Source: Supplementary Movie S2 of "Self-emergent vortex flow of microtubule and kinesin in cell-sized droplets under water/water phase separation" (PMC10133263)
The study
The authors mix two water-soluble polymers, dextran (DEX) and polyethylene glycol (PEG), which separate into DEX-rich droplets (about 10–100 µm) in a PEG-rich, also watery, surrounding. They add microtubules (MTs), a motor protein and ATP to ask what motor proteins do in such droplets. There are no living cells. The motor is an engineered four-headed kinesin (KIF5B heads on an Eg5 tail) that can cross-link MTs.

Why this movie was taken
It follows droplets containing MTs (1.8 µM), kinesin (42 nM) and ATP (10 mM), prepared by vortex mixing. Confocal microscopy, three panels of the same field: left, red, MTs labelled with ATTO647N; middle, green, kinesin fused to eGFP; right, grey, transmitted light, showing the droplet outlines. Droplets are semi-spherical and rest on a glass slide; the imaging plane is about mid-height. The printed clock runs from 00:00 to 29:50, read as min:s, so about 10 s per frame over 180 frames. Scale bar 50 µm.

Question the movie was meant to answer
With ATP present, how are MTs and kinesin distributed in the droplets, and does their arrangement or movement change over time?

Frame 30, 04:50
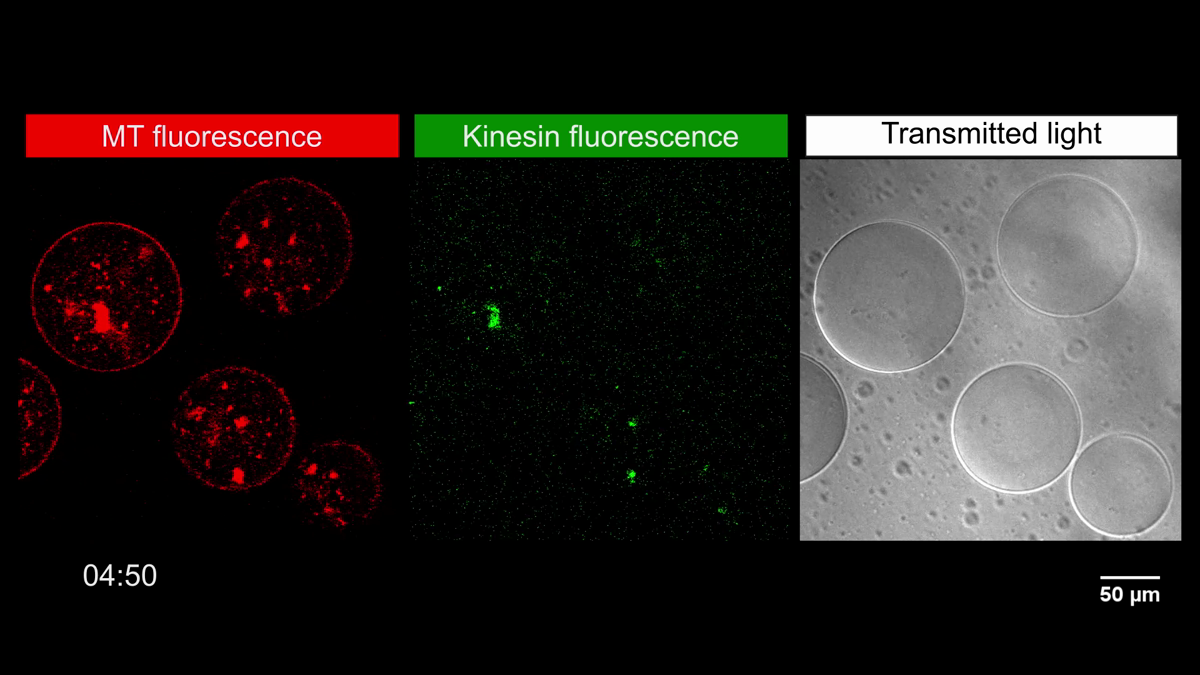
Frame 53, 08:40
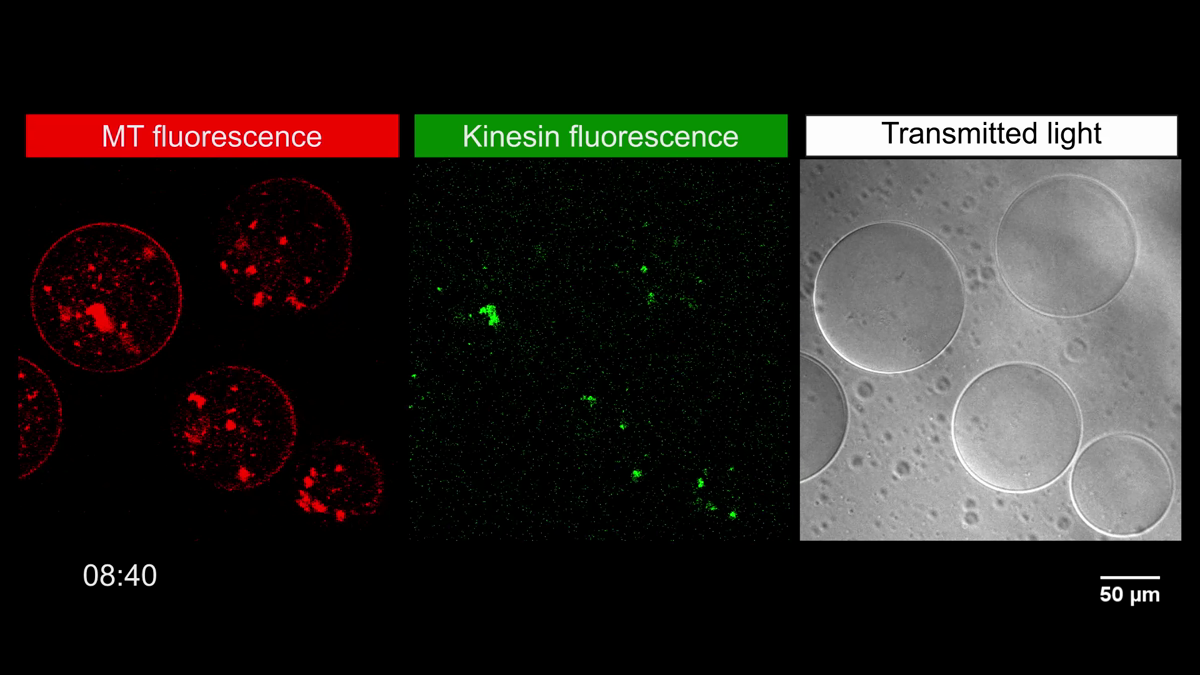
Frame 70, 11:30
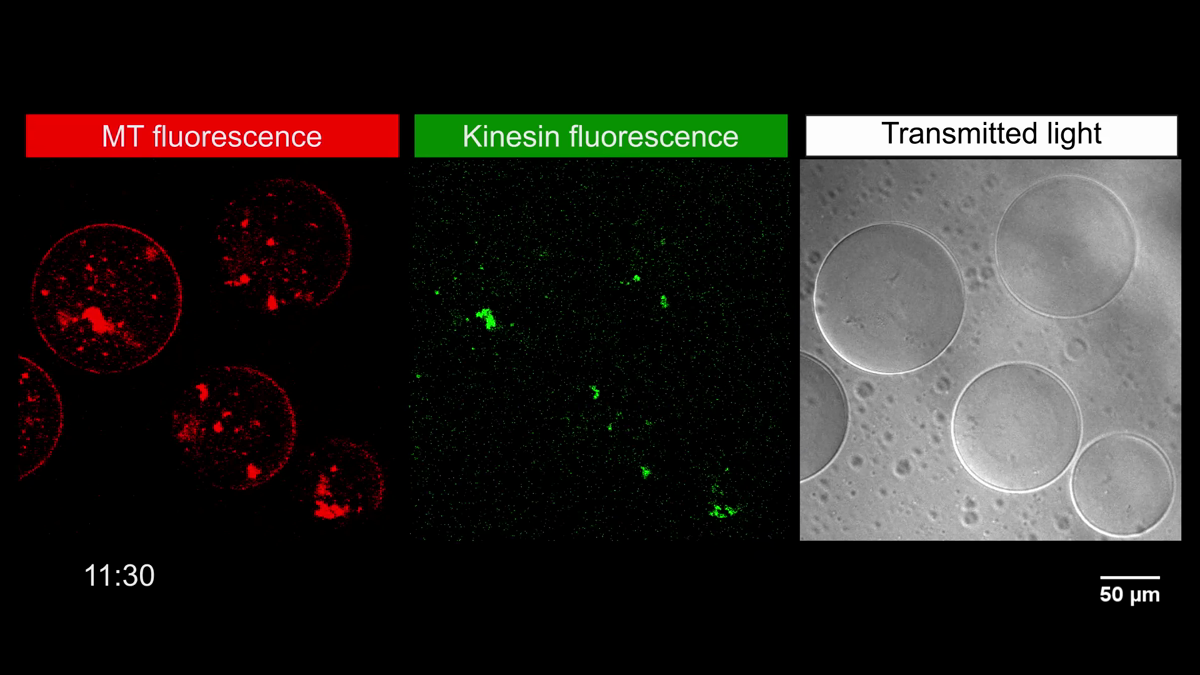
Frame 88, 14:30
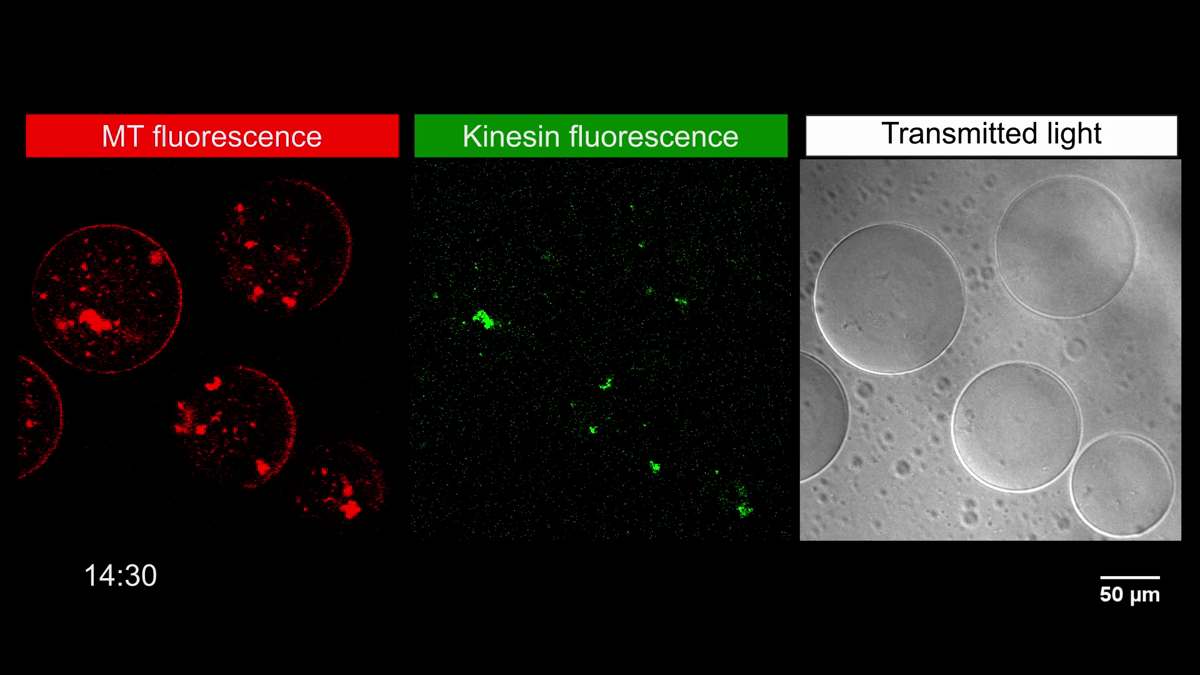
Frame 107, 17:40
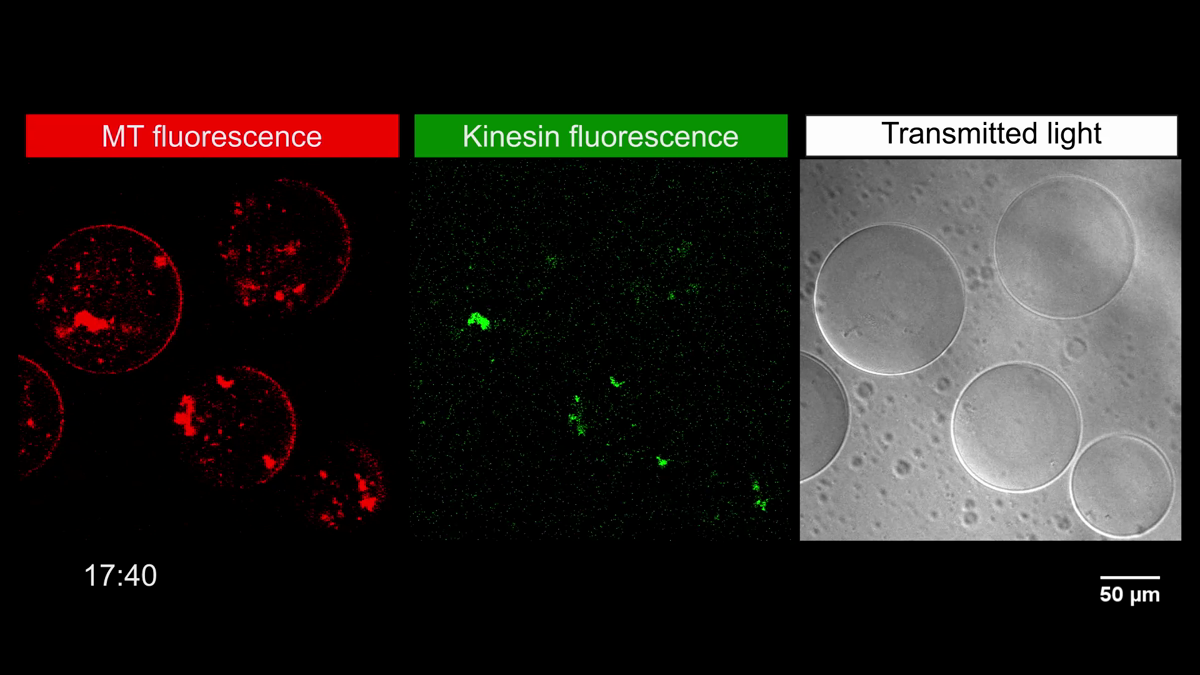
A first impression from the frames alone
Neighbouring droplets polarise in the same direction. Frames: the MT layer survives on the same side in the three fully visible large droplets, and the smallest droplet's mass ends on that side. Spontaneous, independent symmetry breaking should give scattered directions. Inference: an outside cue (slow PEG flow, chamber gradient, tilt) or coupling between droplets through the PEG sets direction. PEG streaming past pinned droplets could even produce caps and loops passively. Against strong streaming, the small surrounding droplets in transmitted light appear to stay put, though they may be stuck to the glass. A blurred dark shadow lies in the transmitted panel beyond the upper droplet, on the side the caps face, and could mark a bubble or chamber feature. The sample is only a few droplets.

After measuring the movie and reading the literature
Motor-filled droplets all polarise toward one image side
In 9 of 9 measurable droplets from three movies the filament coat ends up on the right side of the picture; the alignment of neighbours is already in the paper, but the same side recurring from movie to movie hints, without proving it, at a cue outside the droplets.

With ATP, the MT coat of each droplet is swept along the interface to one pole, leaving a cap. Do neighbours choose the same pole, and why?

They do. In 9 of 9 droplets with a measurable rim, from three movies, the cap ends within 20 degrees of image right. In S2 the large, upper and central caps point at 0, 3 and 3 degrees; the smallest droplet's MT mass moves from the bottom to 3 degrees, and the cut-off left droplet shows a right cap. In S1 five rims start biased downward and turn to between -20 and -1 degrees. S3's single droplet is capped at right. S4, with more MTs and no vortices, has no common cap in 3 clean fits, so uneven illumination is unlikely. The result holds for the rim only: the brightness centre of all MTs points elsewhere in the larger droplets, because clumps sit inside.

This is largely in print. The paper says neighbouring vortices synchronise and suggests ATP outside the droplets; a referee raised the alignment and the authors said data were too few to claim it.

What I did not find in print is the repetition of the image side across recordings (p about 0.003 for three random fields). Coupling between neighbours does not predict that. An outside bias acting on the motor-driven instability does, but it is untested: no rotated chamber, sealed edges, isolated droplets or free tracers are available. Evidence against a single uniform cue is real: published Fig 3c arrows share an axis (axial R 0.91 for ten droplets) but not a direction (polar R 0.22), with opposite signs in adjacent droplets. Three fields may also be selected or rotated.

Two details of the first interpretation change. The dark shadow is an optical background shared by S1, S2 and S4. Strong streaming is not supported, since reliably matched background droplets move at most 2 px in 30 min, although they may be stuck. Droplet drift does not decide: of nine in S1 and S2, two move clearly away from the cap and none clearly toward it, while S3's moves toward it over an unevenly moving background.

The nearest outside relative, PMC7960712, shows that an imposed polymer gradient can align coats on PEG/DEX droplets. It shows that such a bias is possible, not that it existed here. The finding is thus real, mostly known, with one open point: why the same side each time.

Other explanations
1. Coupling between droplets through the PEG phase (authors: ATP concentration, or hydrodynamic in the reply). About 30%. For: gradual alignment; same-direction clusters in Fig 3c. Against: does not predict the same image side in three movies; onsets differ. May coexist with a cue.
2. Coincidence or field selection across movies, with either cause within a field. About 12%. Three fields only.
3. Passive streaming by PEG flow alone. Under 5%. Reliable background droplets stay within 2 px in S2, but may be stuck to glass. S4 forms no caps; no flow without ATP in the paper. Slow biasing flow not excluded.
4. Pure Marangoni flow in a polymer gradient. About 3% alone; possible as the bias.
5. Imaging or illumination artefact. Under 3%: rims start nearly complete and S4 keeps them.
6. Shadow as chamber feature: refuted. Its low-pass pattern recurs in S1, S2 and S4 (r 0.88 to 0.93; flipped control 0.31 to 0.36), so it belongs to the optics.
Translation, counted: of nine S1/S2 droplets, two move clearly away from the cap beyond background (S2 upper 6 px, S1 big 12 px), the other seven move about as little as background, and none clearly toward the cap. S1 background moved -4 to +2 px where well matched. S3's droplet moves 12 px toward its cap, with uneven background motion of 0 to +18 px in well-tracked places. So drift does not settle the cause.

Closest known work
PMC10133263 (source, opened): nearest. Same alignment in the same movies, attributed to coupling. Left as new: only that the same image side recurs in S1, S2 and S3, and its implication of an outside cue.
PMC7960712 (opened, passages): PEG/DEX droplets in an imposed polymer gradient become Janus, liposome coat at the rear, aligned with the gradient, moving away from the coated pole on nearly parallel paths. Same: polymers, shared polarity. Differs: imposed gradient, no motors.
PMC7349012 (opened, passages): ATP-driven directional cortical flow inside single emulsion droplets; no shared direction in the passages read.
PMC7173961 (abstract only): polar contraction centres in extract droplets.
Searches 29-31, 33-35, 39 gave no other report of shared polarity in motor-filled aqueous droplets.

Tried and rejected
Shadow as chamber feature: rejected. Strong PEG streaming: no displacement in reliably matched background, but no free tracers. Caps radiating from Fig 3c's big droplet or field centre: moderate fit (mean cosine 0.64, 0.68). Whole-droplet brightness centre as cap measure: follows the smallest S2 droplet and S1 D and E, fails for the larger droplets with interior clumps. S3 template matching failed over the whole movie; stepwise tracking was mixed. Smallest S2 rim fit failed; first centroid run returned nothing. S4 a (cut) and b (unstable fit) not used.

